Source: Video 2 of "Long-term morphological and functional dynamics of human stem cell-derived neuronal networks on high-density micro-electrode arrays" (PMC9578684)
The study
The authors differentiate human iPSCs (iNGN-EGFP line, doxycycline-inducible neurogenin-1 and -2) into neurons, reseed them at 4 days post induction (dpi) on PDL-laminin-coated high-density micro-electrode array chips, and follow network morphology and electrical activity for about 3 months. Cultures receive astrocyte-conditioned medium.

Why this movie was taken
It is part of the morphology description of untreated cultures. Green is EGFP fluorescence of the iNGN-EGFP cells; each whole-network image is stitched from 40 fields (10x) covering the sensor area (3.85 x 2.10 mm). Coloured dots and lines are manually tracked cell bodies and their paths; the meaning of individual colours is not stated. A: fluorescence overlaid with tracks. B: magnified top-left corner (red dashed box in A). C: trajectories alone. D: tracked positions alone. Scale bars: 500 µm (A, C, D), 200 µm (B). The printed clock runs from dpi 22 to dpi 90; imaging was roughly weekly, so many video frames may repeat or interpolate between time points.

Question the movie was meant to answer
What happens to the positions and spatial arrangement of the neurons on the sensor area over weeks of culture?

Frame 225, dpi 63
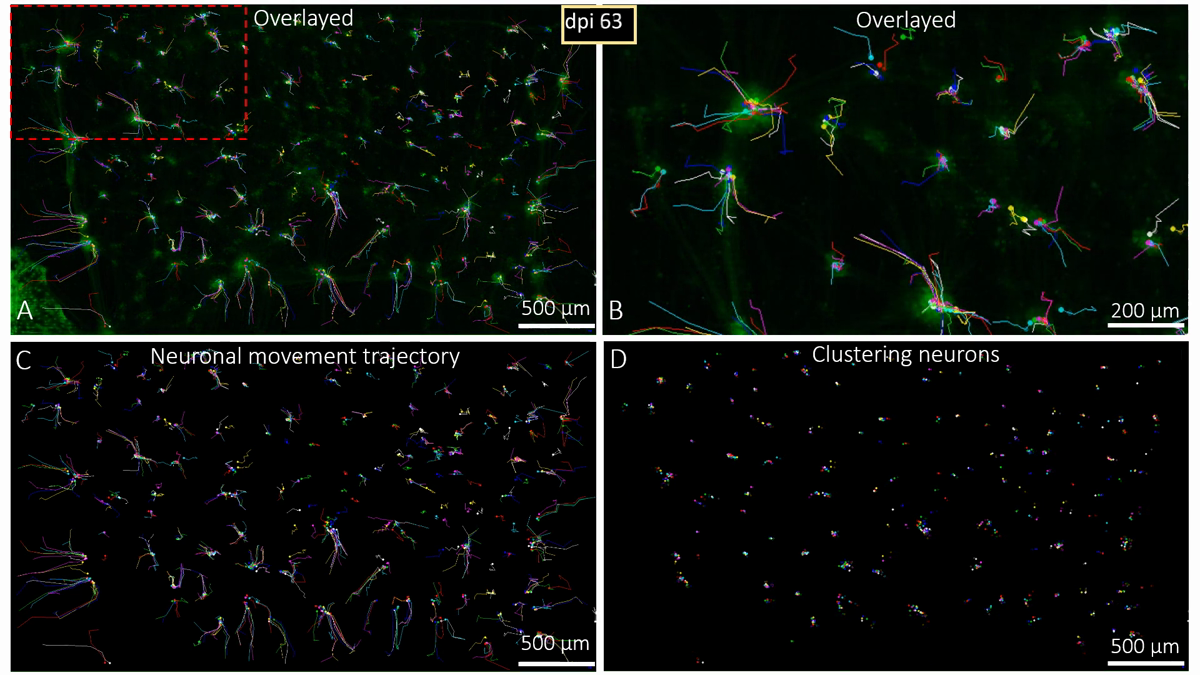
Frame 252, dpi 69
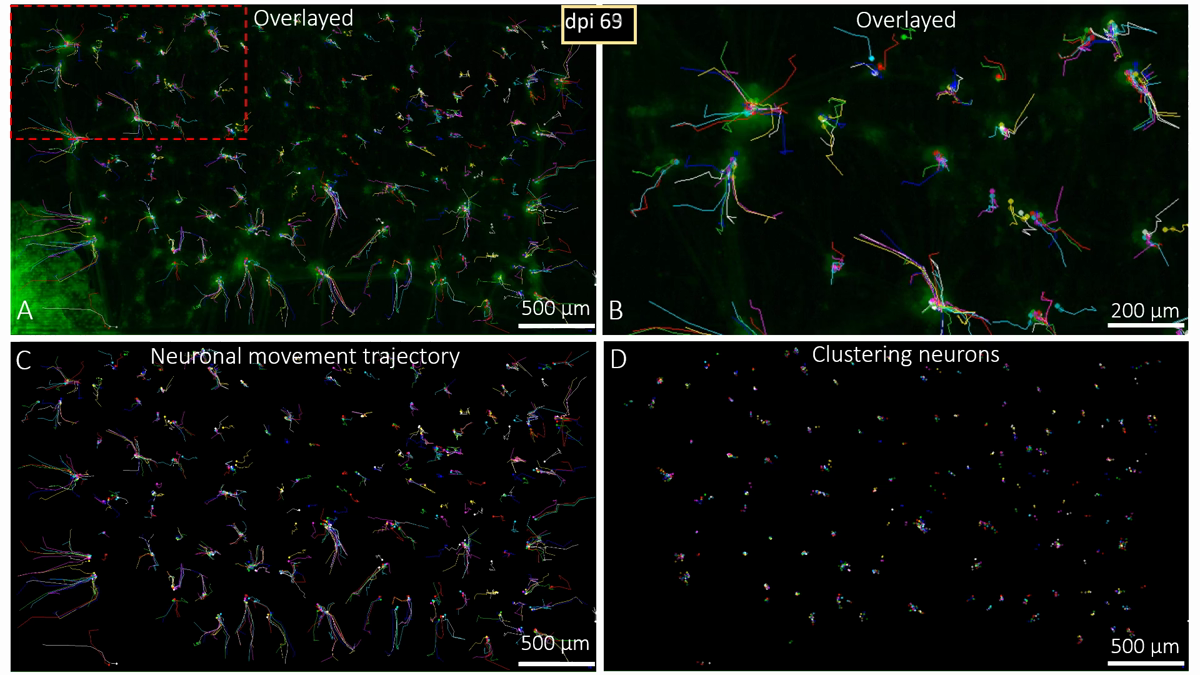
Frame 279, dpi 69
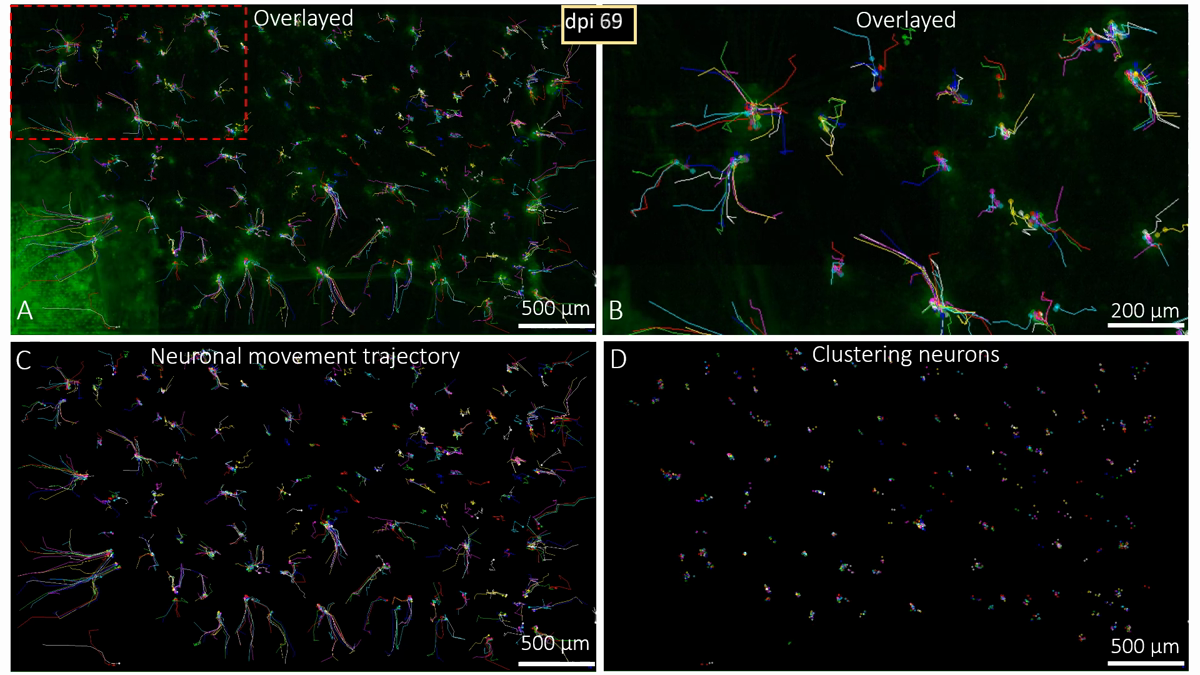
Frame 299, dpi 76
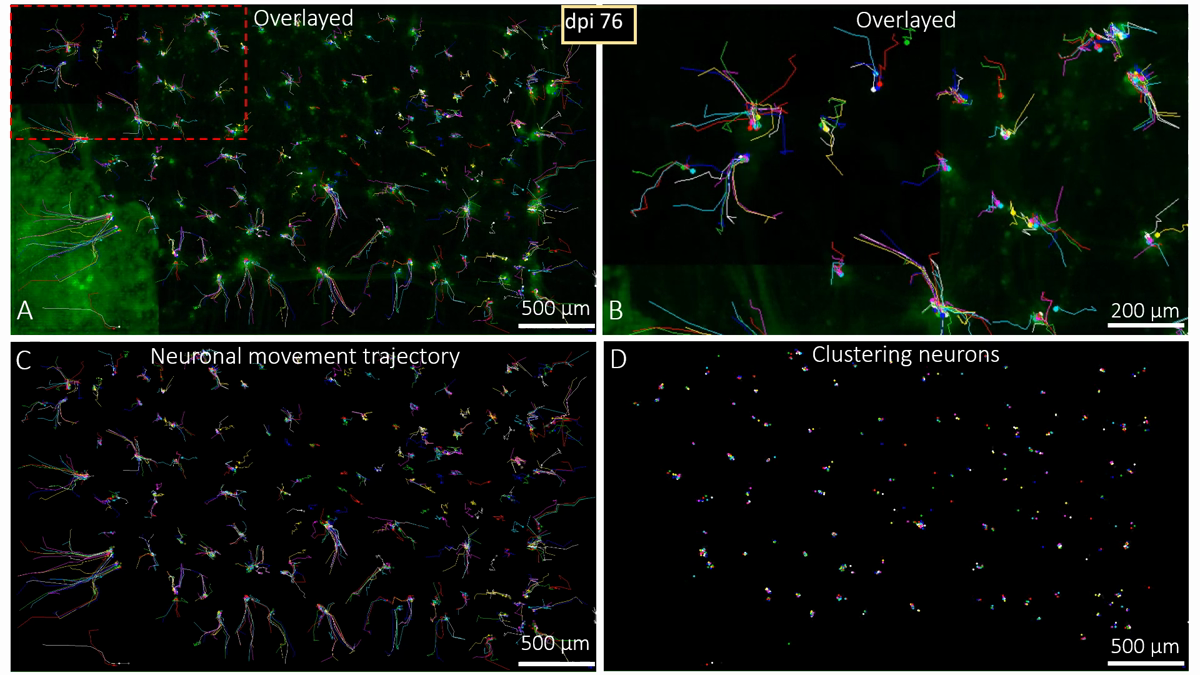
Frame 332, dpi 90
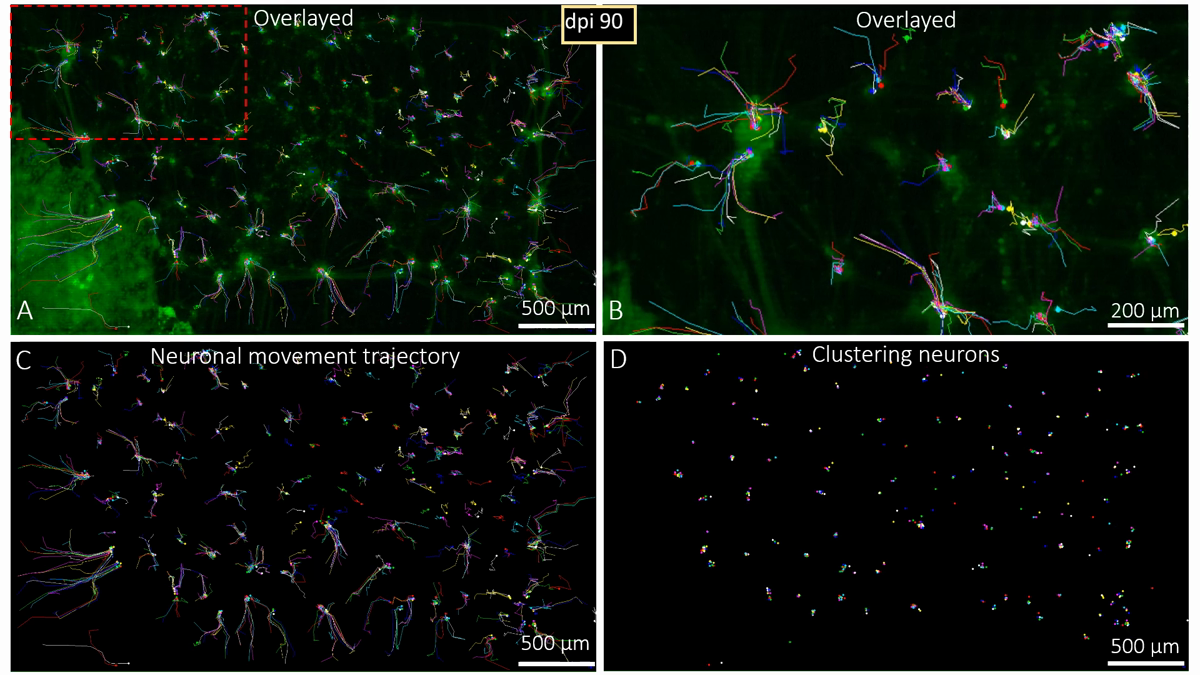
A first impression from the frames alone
A late second tissue spreads while the neuronal clumps are nearly stationary. Frames: the untracked, granular EGFP-positive mass appears by dpi 63, enlarges by dpi 69 and reaches or covers neighbouring clumps by dpi 76, while most tracked centres barely move. Its texture is a continuous sheet, unlike the compact clumps. Established: neurogenin-induced cells normally leave the cell cycle, so expansion at this age is unexpected if it is growth. Inference: possibilities include residual proliferating progenitors, a migrating or unfolding sheet, or a detached neuronal layer folding in from outside. EGFP ties it to the iNGN line, which argues against contaminating non-human cells.

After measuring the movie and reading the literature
A green cell sheet invades one neuron chip
On one chip, after about nine weeks, a continuous green sheet of cells enters a corner and covers or displaces neuron clumps in its path, and diffuse electrical activity then appears in that area; whether the sheet grew or slid in was not tested.

What could not be tested comes first: no marker, division or depth data exist, and tracking texture inside the sheet failed, so the movies cannot say whether this tissue grew or moved in. Everything below concerns one chip.

By two months these induced human neurons had gathered into compact clumps joined by axon bundles, and most tracked positions had nearly stopped changing. Then one corner changed. At dpi 55 it held fibres and clumps; on 4 of 4 later imaging days it held a continuous, sharp-edged EGFP-positive sheet. Outlines give 0.15, 0.42, 0.84 and 1.05 mm2 at dpi 63, 69, 76 and 90, with the front slowing from about 42 to 11 um per day.

The first reader saw a real event, with corrections. The sheet labelled dpi 76 in Video 2 is the dpi 90 image up to a tile seam (3 of 3 patches); Video 1 and Fig. 2A have separate, smaller dpi 76 sheets. Clumps in the path were not all stationary: 3 of 6 resolvable dots moved over 60 um in dpi 69-76, median 96 um, against zero elsewhere. This is weak support for pushing, because dots there already moved 30-36 um per interval before contact, the corner image is spliced, and the same matching failed in the next interval. Part of the granularity from dpi 69 is the electrode grid.

Activity maps add one fact. The zone covered at dpi 69 was nearly silent that day (2% coloured), then 26% at dpi 76 and 51% at dpi 90, while the rest rose from 8.5 to 13%. It is diffuse. Scales differ between days, alignment was weak and one block may be an artefact. Active neurons probably lie in, under or beside the sheet.

I lean to tissue from outside the field sliding or folding inward (about 45%): aggregates and converging bundles occupied that corner from dpi 28 and borders had been moving inward. Residual dividing cells are nearly as likely (about 40%): Ara-C at 3 dpi may have left survivors, and arrival was electrically silent.

Fig. 2A and Supp. Fig. 2 picture the sheet, while the text I read does not mention it; Supp. Fig. 1 and the full Discussion remain unread. Detachment and contaminating dividing cells are known culture problems. The practical point is narrow: late activity from this corner may not come from the original network.

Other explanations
1. Residual proliferating iNGN cells or progenitors, alone or mixed with neurons (about 40%). For: cobblestone-like sheet with smooth margin at dpi 63; near-silent on arrival; outlined area rises about sevenfold in 27 days. Against: Ara-C at 3 dpi; front slows; later activity needs active neurons in, under or beside it. No Ki67 or EdU, so not excluded.
2. Sub-question under either origin: the activity comes from overrun neurons whose signal is altered by the covering tissue (about 40%). For: clumps were covered and the activity is diffuse. Against: the dpi 69 zone held few active sites before.
3. Sheet is debris, glare or an image from another field (under 5%). Against: separate images on 4 of 4 days. For: the Video 2 splice and the electrode-grid texture are real artefacts.
4. Rat astrocytes (under 3%): signal is EGFP; astrocytes were on separate coverslips.
The remainder is a mixture or something not considered.

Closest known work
PMC9578684 (source, opened): nearest. It pictures the same event and reports clumping, weekly shifts and network detachment on excluded chips; the text I read does not describe the sheet.
PMC5215418 (opened by keyword): iNGN neurons followed to 112 days with astrocytes, nearly pure neurons; no invading sheet in passages returned.
PMC10985965 (opened by keyword): Ngn2 neurons given Ara-C to stop proliferation and remove non-neuronal cells, so contaminating dividing cells are an expected problem; no late sheet in passages returned.
PMC5063571 (abstract only): remnant immature iPSC-derived progenitors overgrow after transplantation.
Left as new: only the measured time course on one chip, the activity that follows in the covered zone, and the Video 2 splice.

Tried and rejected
Threshold masks for area: failed (clock label, dim dpi 76 fields). Fluorescence as cell mass: rejected. Counting cells from granules: rejected after the electrode-pitch peak. Dpi 76 geometry from Video 2: rejected as spliced. Texture tracking of sliding versus growth: uninformative. The 115 um displacement at dpi 76-90: withdrawn as a likely matching error. Four literature searches found no paper describing such a sheet, but they match titles and abstracts only.

